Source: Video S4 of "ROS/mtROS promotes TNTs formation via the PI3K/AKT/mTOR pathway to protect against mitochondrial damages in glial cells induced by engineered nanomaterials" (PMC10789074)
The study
The authors expose cultured glial cells (mouse primary cortical astrocytes and human U251 glioma cells) to three engineered nanomaterials (cobalt nanoparticles, titanium dioxide nanoparticles, multi-walled carbon nanotubes) and study toxicity and tunneling nanotubes, thin F-actin-rich membrane bridges between cells that do not touch the substrate.

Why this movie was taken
It is the carbon nanotube condition in a set of four vesicle movies (control and three nanomaterials). The cells are primary astrocytes from newborn C57BL/6 mice. Red is DiD, a membrane dye used to label tunneling nanotubes and vesicles; the nanomaterial itself has no stated label. Single panel, high-content screening system. The methods give one image every 15 min for 24 h. An HH:MM clock starts at 00:00; clock and scale bar are absent from the last frame. Scale bar 25 µm. The dose for astrocytes and the delay between adding nanotubes and 00:00 are not clearly stated.

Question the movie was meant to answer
During exposure to carbon nanotubes, do membrane connections between astrocytes change, and do DiD-labelled vesicles move along them, and how fast?

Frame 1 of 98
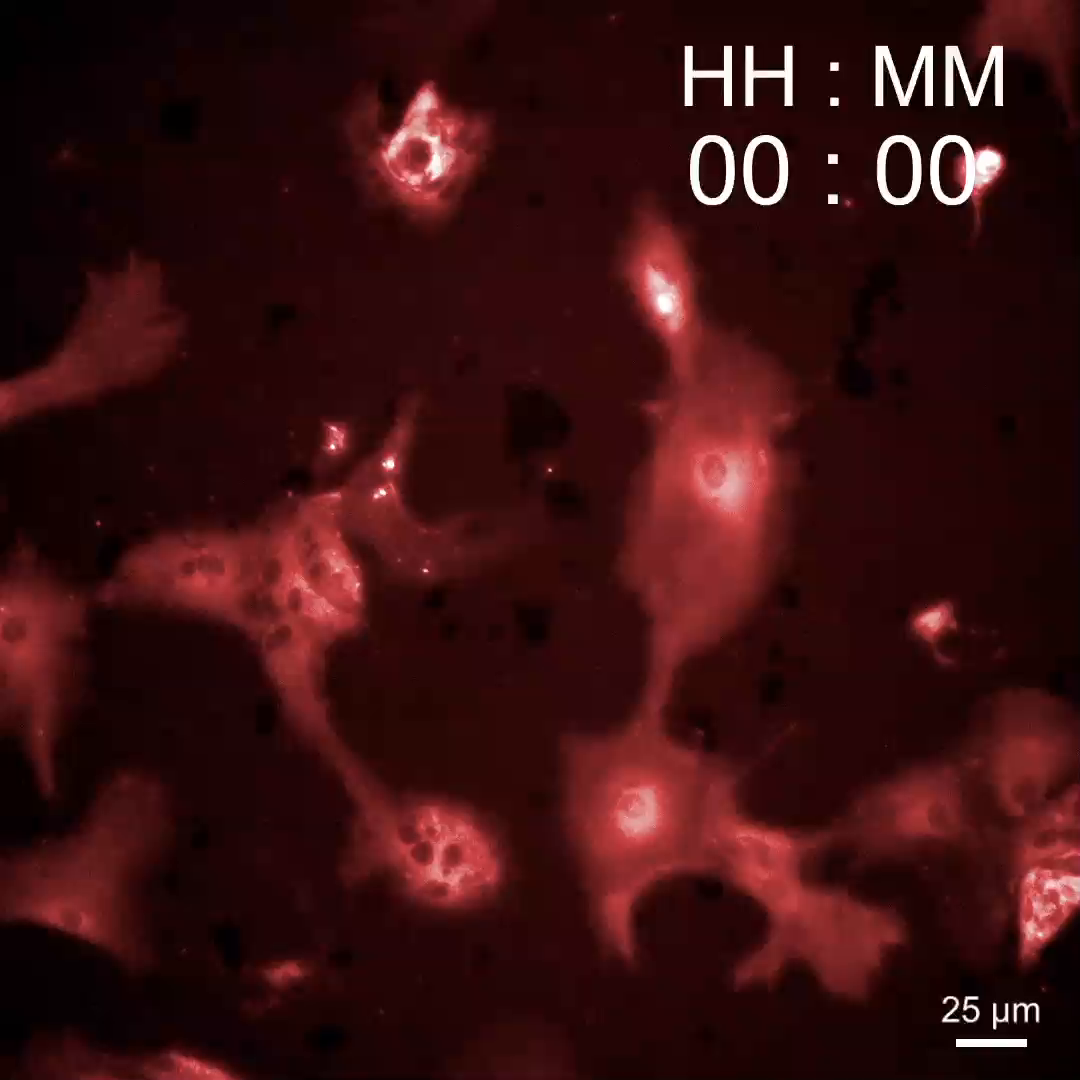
These are primary mouse astrocytes, flat glial cells that spread on the substrate and reach neighbours with actin- and microtubule-supported processes. In other work, stressed astrocytes also form tunneling nanotubes, thin F-actin bridges that hang free of the substrate and can carry vesicles and organelles. The experiment asks whether carbon nanotubes change these links and whether cargo moves along them. DiD inserts into the plasma membrane and enters cells by endocytosis, so it marks cell outlines, bridges and vesicles alike.

The culture is sparse and most astrocytes are still spread, with DiD concentrated beside the nucleus, probably in endosomes and lysosomes. Several neighbours are already joined: the large central astrocyte meets the cell below through a neck roughly 10 µm wide, far too thick for a tunneling nanotube. A better candidate is the faint, straight thread about 30 µm long leaving that lower cell, but it reaches no visible partner, so it could be a filopodium or retraction fibre. Some cells contain several round, dye-free spaces, probably vacuoles alongside the nucleus. Small, intense bodies may be dying cells or fragments. The dark clumps between cells are probably light-absorbing nanotube agglomerates, though they carry no label. One frame cannot show transport or attribute any of this to exposure.

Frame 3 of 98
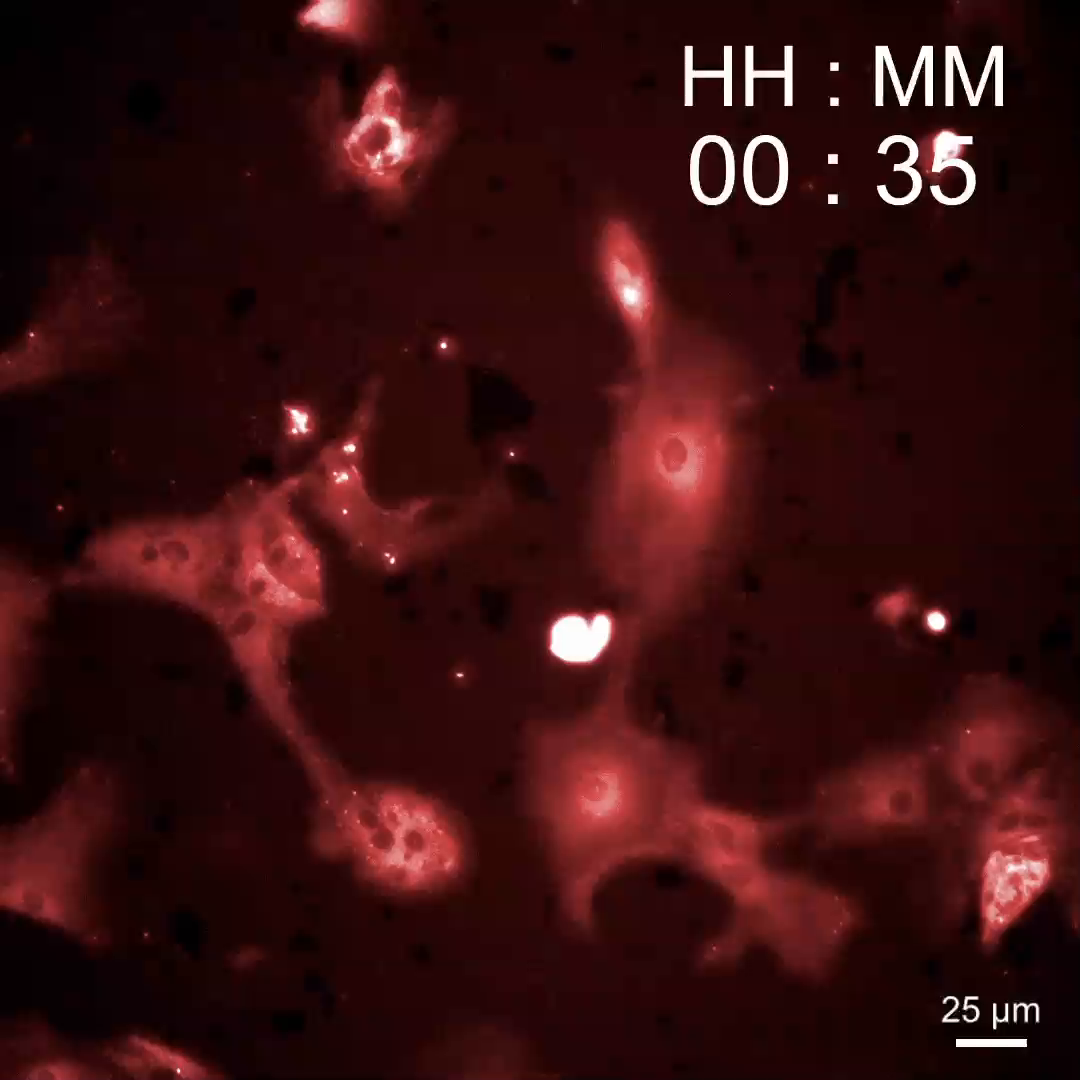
The astrocyte network largely holds its shape over these 35 minutes, while strongly DiD-labelled bodies arrive among the cells. By 00:17 a two-lobed body about 20 µm across lies beside the neck joining the central astrocyte to the cell below, and it stays there. No neighbour rounded up to produce it, so it is probably a detached, dying cell or membrane debris that settled from the medium. Smaller bodies also appear, including one by 00:35 beside the compact cell to the right. Their arrival alone does not show nanotube toxicity.

The neck persists, but the straight thread is no longer visible; it may have retracted, although softer focus could hide it. Extra puncta in the thin, arched cell could likewise be vesicles coming into focus. The dark clumps keep their places relative to the cells, suggesting they rest on the substrate. No vesicle can be followed along a bridge: motor-driven cargo at about 1 µm/s would cross 30 µm in half a minute, far less than the roughly 17 minutes between images.

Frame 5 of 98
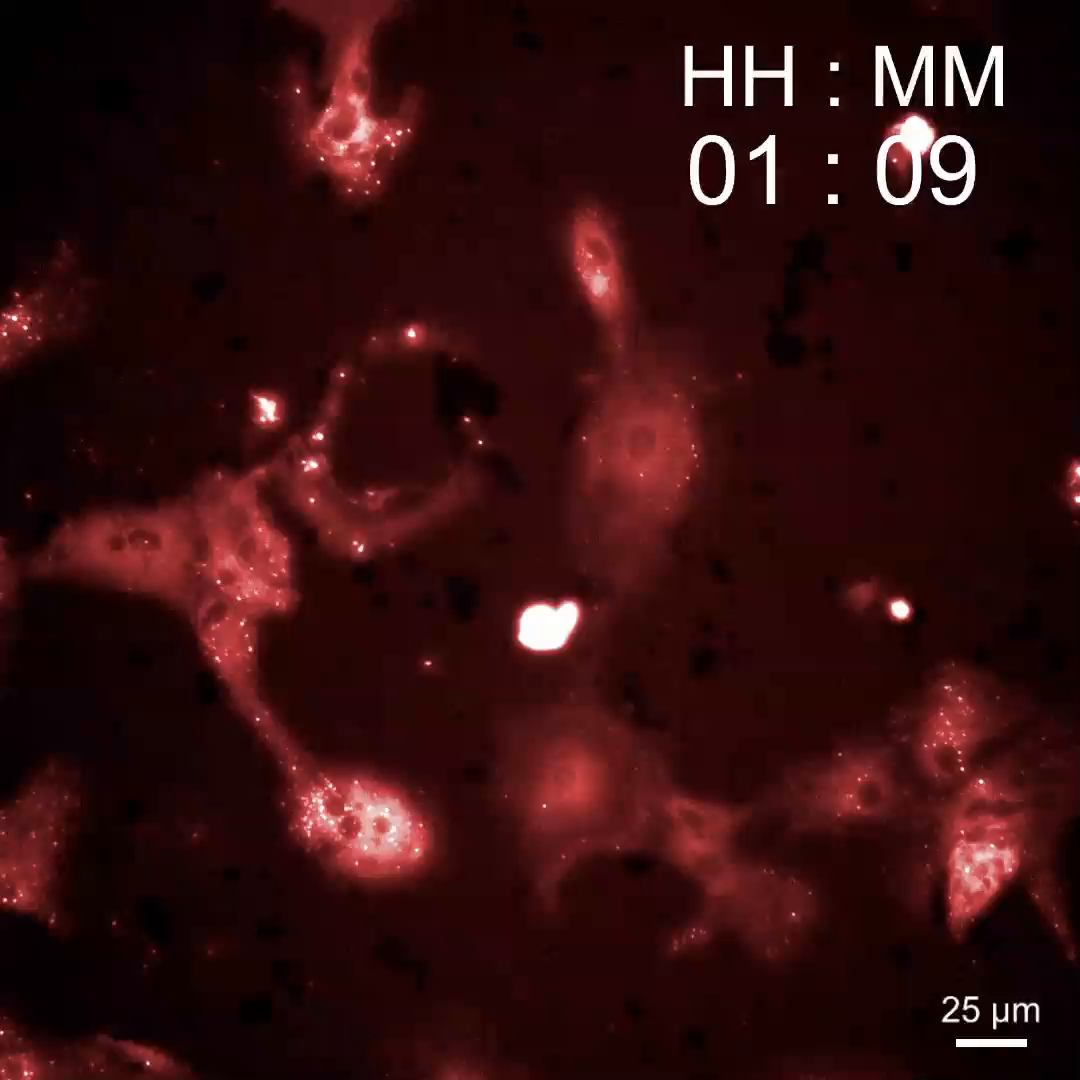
The astrocytes now show many small DiD-rich vesicles, most clearly in the lower-left cell, along its process and in the cell near the top. This fits continued endocytosis delivering labelled membrane to endosomes and lysosomes. However, puncta sharpened in many cells together while the central nuclei blurred, so a focus change probably accounts for part of the increase. The 00:35 and 00:52 images match even in vesicle positions, suggesting a repeated frame, so the change cannot be timed within the interval.

The arched astrocyte now appears as a nearly closed ring about 55 µm across, with puncta along its rim beside the dark agglomerate. Its thin arms may have extended or simply come into view. The cell near the top is joined by a broad stalk to material above it, too thick for a tunneling nanotube. The central neck has faded, which could mean thinning or defocus. Puncta within the lower-left process suggest cargo there, but direction and speed remain unresolved.

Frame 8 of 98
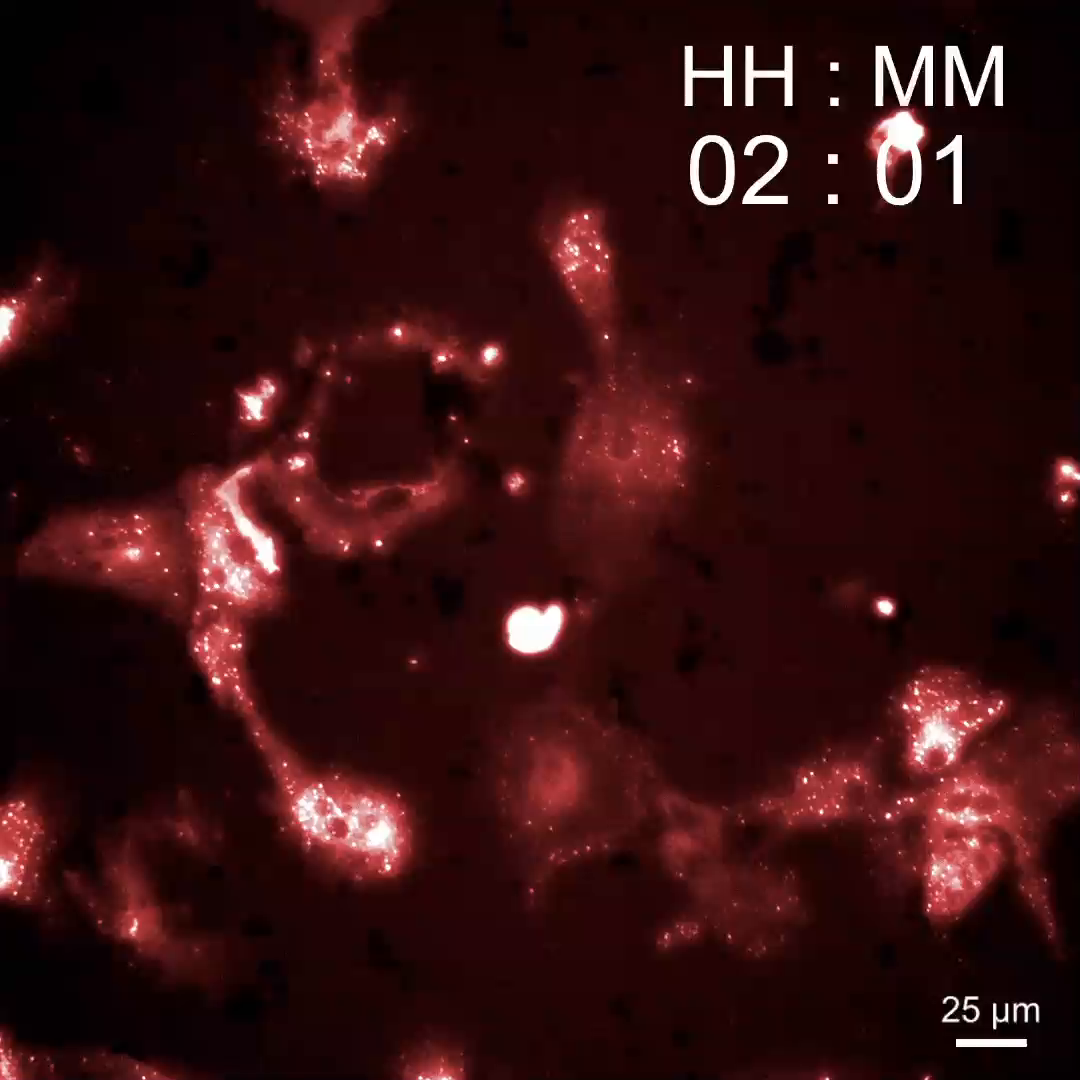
The astrocytes are concentrating DiD in vesicles, in some cells beside the nucleus. That fits endocytosed membrane being carried inward along microtubules to late endosomes and lysosomes. The smooth left-hand cell acquires scattered puncta by 01:44 and a compact cluster by 02:01, while the upper cell of the right-hand group builds a strong perinuclear patch. The gain is uneven between cells, so focus alone probably does not explain it, although it may still sharpen the puncta.

Beside the ring-shaped astrocyte, its neighbour develops an intensely labelled margin about 35 µm long, faint at 01:44 and strong at 02:01. This is probably a folded or ruffled edge stacking membrane; adherent debris is less likely. The left-hand cell's tail keeps its place relative to the substrate; the partner it touched dims and slides out of view as the field drifts, so the parting there is not evidence of retraction.

The long process of the lower-left cell persists and looks slimmer. Its puncta rearrange between images, so cargo movement is plausible, but no vesicle can be matched to give a speed or show transfer. It remains several micrometres wide, too thick for a tunneling nanotube.

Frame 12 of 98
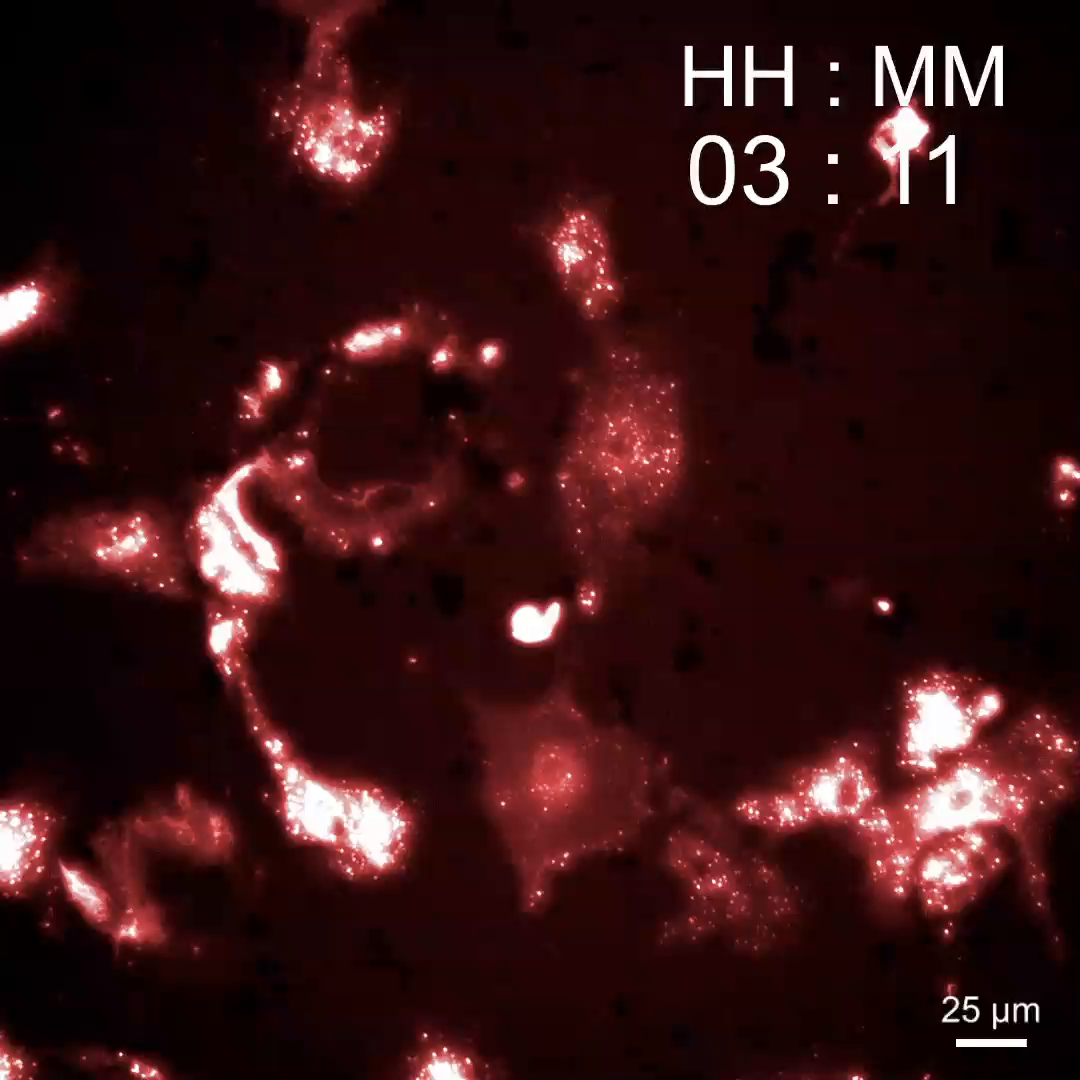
The astrocytes keep loading DiD into endosomes and lysosomes. By 03:11 labelled vesicles crowd around the dark nuclei of the right-hand group, saturating parts of the image, while the smooth cell below the central neck stays sparsely punctate. Uptake and inward transport therefore probably differ between cells. The 02:01 and 02:19 images look identical, so changes first seen at 02:36 cannot be timed more closely.

Cell contacts are also being remodelled. The central astrocyte narrows toward its lower neighbour into a tail with a punctate tip, leaving at most a faint strand where the broad neck was. Above it, the small cell draws in its tapered tail, opening a visible gap. Both fit actomyosin-driven retraction, which also occurs in ordinary migration. The lower-left cell's long process becomes thinner and beaded, as vesicles bunch or membrane swells.

A faint strand roughly 25 µm long now leaves the bright body behind the clock, but without a visible partner it could be a filopodium. No bridge transport can be tracked.

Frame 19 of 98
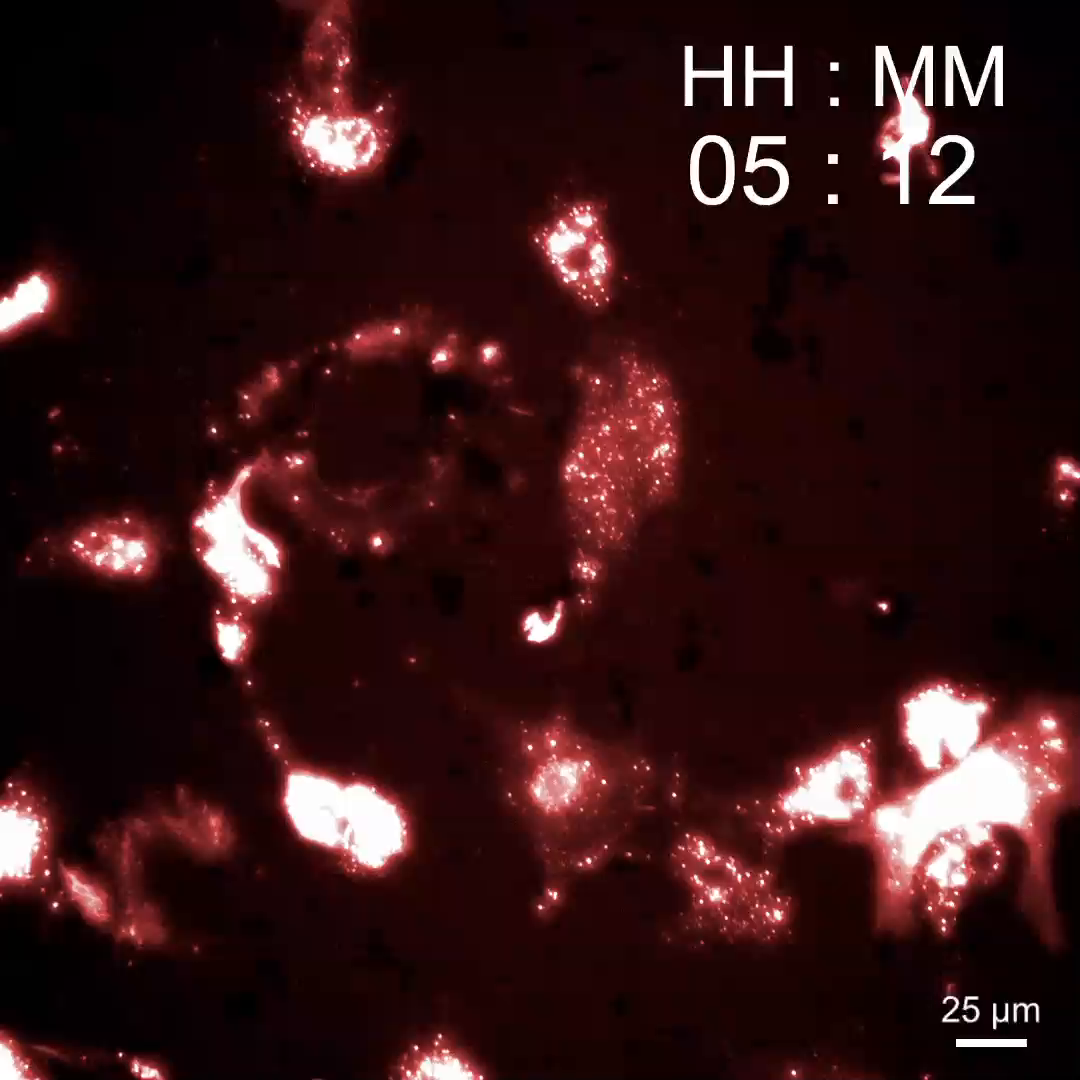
The smooth cell below the former neck now shifts DiD from its surface into vesicles, as its neighbours did earlier. Its diffuse label fades from about 03:45 to 04:37 while puncta and a perinuclear patch appear, which fits endocytosis, although cell thinning or defocus could contribute. In the right-hand group, the middle cell saturates and hides its nucleus by 03:45. The arched cell dims meanwhile, so a uniform gain in brightness cannot explain this. Vesicle accumulation and cell thickening are both plausible.

The lower-left astrocyte condenses into a smooth two-lobed body, and its process thins to a faint, beaded thread roughly 40 µm long by 04:37. The process probably loses cytoplasm and vesicles as actomyosin pulls the cell in. In other systems, tunneling nanotubes can remain when joined cells part, but this could equally be a retraction fibre; substrate contact is unknown. The left-hand cell pulls back on the side facing its neighbour, opening a gap between their bodies. Such compaction could reflect stress, but an astrocyte in the untreated control movie also draws in its arms and fills with vesicles by 05:12, so nanotubes are not needed to explain it. Beads remain on the thread, without traceable direction or speed.

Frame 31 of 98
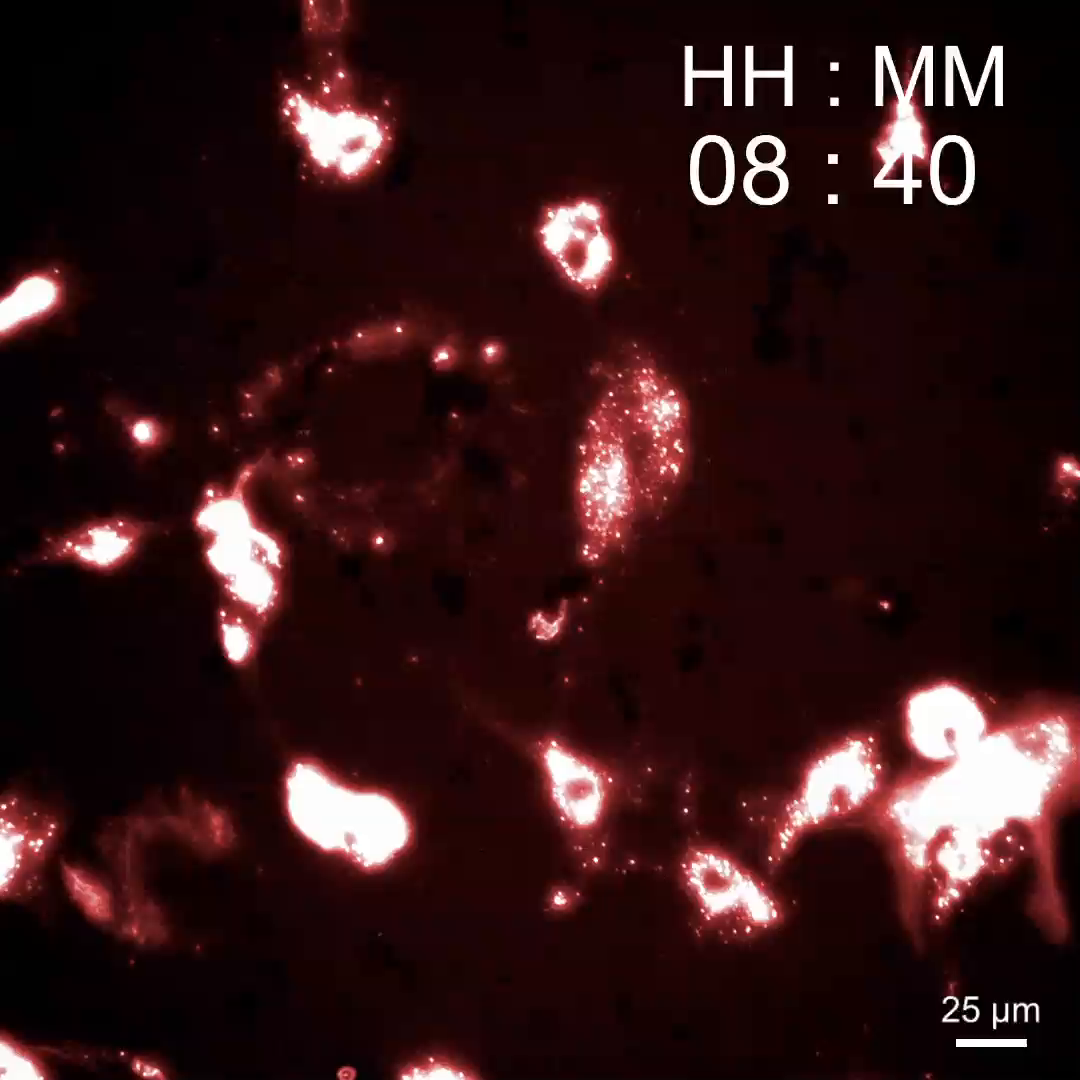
The astrocytes are drawing their thin margins inward and packing DiD-rich endosomes and lysosomes beside the nucleus, a trend now reaching the late-loading cells. The cell below the former neck contracts most between 05:46 and 07:30, from a broad, faint sheet to a teardrop about 35 µm long with vesicles ringing its nucleus. Actomyosin contraction combined with inward, probably dynein-driven, transport would produce both changes. Puncta stay along its former edge, and its lower corner is left behind as a separate DiD-rich clump, probably on retraction fibres. The central astrocyte follows more slowly, gathering vesicles from about 07:30 as its tail shortens.

The lower-left cell appears to take back the vesicles on its thread, which spans about 40 µm to the bright lobe of the cell above. Beads occupy much of the thread until about 06:40, only its lower half at 06:56, and the stretch next to the lower cell by 07:30; the last sits at that cell's edge at 08:05, and by 08:22 only a faint trace remains. The edge of the cell hardly moves, so the beads advance along the thread, about 30 µm in 3 h and roughly 10 µm between the closest pair of matching images. Single beads may be confused between images, so true speeds could be higher. None is seen entering the upper cell. The body beside the old neck dims without any demonstrated transfer, supporting debris over a living cell.

